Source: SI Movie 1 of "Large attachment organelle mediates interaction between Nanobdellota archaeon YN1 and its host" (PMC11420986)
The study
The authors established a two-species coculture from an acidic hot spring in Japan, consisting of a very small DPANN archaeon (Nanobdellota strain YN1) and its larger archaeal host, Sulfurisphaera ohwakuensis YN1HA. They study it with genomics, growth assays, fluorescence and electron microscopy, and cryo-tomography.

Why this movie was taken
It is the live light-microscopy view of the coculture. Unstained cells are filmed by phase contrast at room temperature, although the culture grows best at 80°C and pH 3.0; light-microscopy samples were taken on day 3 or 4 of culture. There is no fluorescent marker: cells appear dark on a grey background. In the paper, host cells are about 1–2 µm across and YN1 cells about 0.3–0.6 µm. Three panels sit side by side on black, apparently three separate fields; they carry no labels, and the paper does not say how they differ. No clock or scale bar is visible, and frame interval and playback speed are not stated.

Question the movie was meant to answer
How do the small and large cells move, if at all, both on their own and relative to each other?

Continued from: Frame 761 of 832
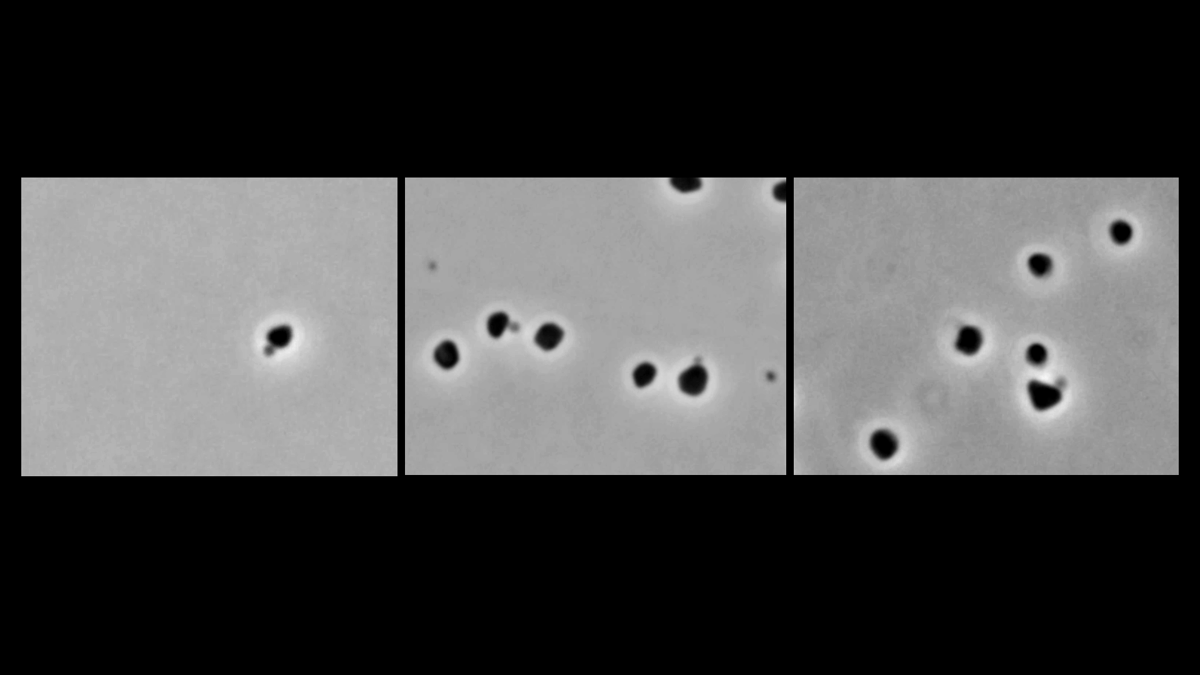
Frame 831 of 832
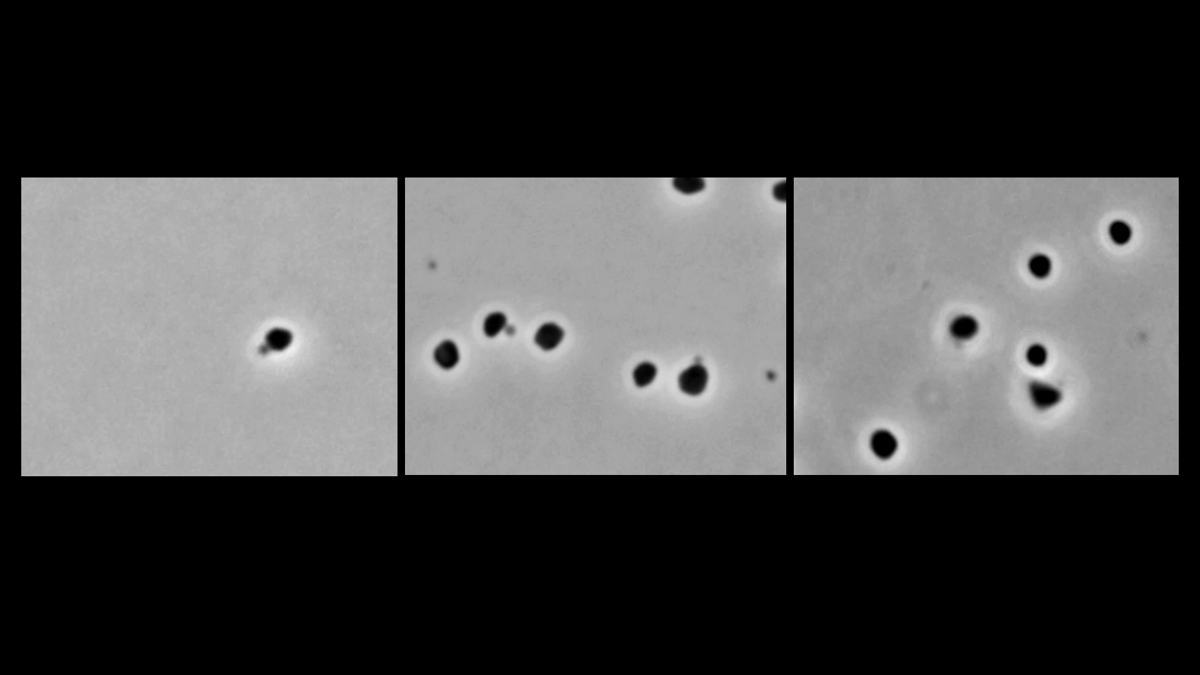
The three mobile hosts end the movie as they began it, tumbling back and forth with their partners held in place. In the middle field, the upper host swings its partner counterclockwise to its upper flank, then clockwise past the starting point. The partner sweeps past the side facing the neighbouring host without transferring. The left-field host turns clockwise by about a fifth of a turn, then roughly halfway back, its partner still at the same end.

The right-field host turns counterclockwise by about a third of a turn. One partner rides from the upper flank down to the underside while the other comes out on the opposite side, faint but again about a quarter-turn away, so the partners that faded in the last note were hidden, not released.

A focal shift blurs the angular cell and its partner while the glass-level hosts stay sharp. It also reveals two free small cells, which hold still and are probably stuck to the glass.

Across the movie, attached YN1 cells move only as passengers, and no capture, release or sustained swimming is seen. Brownian motion suffices, but room temperature may suppress archaellar motility, so this says little about behaviour at 80°C.

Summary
In this coculture, tiny YN1 archaea ride on much larger *Sulfurisphaera* hosts, held to the host surface. DPANN archaea generally depend on such contact for metabolites, though no exchange can be seen here. One partner-bearing host in each field tumbles, and a further host at the middle field's margin is also mobile; most others stay put, probably stuck to the glass. The right-field host rocks both ways, including nearly half a turn clockwise between frames 663 and 725, and its two partners stay about a quarter-turn apart. It wanders across about three diameters yet ends less than half a diameter from its start. The left-field host's partner is first visible faintly around frames 27–47, then clearly by frame 203. It stays at one end of the elongated cell, disappearing and returning as the host tips. The middle-field host carries its partner past a stationary neighbour, ending about four and a half diameters away (frames 1, 413, 585, 831). Stuck hosts in the middle and right fields hold their places, so stage motion does not explain the tumbling there. No capture, release or division was seen.

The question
The movie answers partly. Relative movement is clear: attached YN1 cells turn and travel with their hosts, without visible crawling or transfer (right field, frames 557, 585 and 725; middle field, 413, 585 and 831). On one stuck host, the partner's angle stays within a few degrees all movie. Motion on their own is less clear. Free small cells hold still (frames 1, 413, 831), but they are probably stuck to the glass, so this does not show that YN1 cannot move; about a quarter of free cells of the related *Nanobdella aerobiophila* swim on a heated stage (PMC11104419). The mobile hosts' motion fits Brownian motion. In the left and right fields, the balance between wandering and turning is what thermal motion predicts for cells of this size, a test that needs no frame interval. The middle host's net shift is about twice the random-walk expectation; chance, slow flow or weak surface motility could explain it. No sustained swimming or spinning appears, but room temperature may have silenced motility used at 80°C.

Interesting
1. The two right-field partners keep their spacing, about 93° when both are clear, through repeated turns. YN1 may be held by a stiff attachment organelle rather than a loose tether: the paper's three-dimensional movie shows cone structures where YN1 meets its host, and in *N. aerobiophila* every contact has such an organelle (PMC11104419). I am confident of fixed attachment, but this movie does not show its molecular basis. Tracking at 80°C could test whether it stays fixed in active cells.

2. The left-field partner sits at one end of its host, and the middle-field host looks flattened on its partner's side. YN1 may prefer certain sites or deform the envelope there; *Sulfolobus* cells also flatten where they touch other cells (PMC8383144). Confidence is low: these are single cells, and phase halo could mimic flattening. Attachment angles could be mapped on many hosts, with electron microscopy of the contacts.

3. Three of the four mobile hosts carry partners, whereas most stationary hosts show none. Attached YN1 might hinder host adhesion to glass. Confidence is very low: the fourth mobile host shows no partner on its visible part, two stationary cells do carry one, and the fields may have been chosen for this. Adhesion of infected and uninfected hosts could be compared in unselected fields.

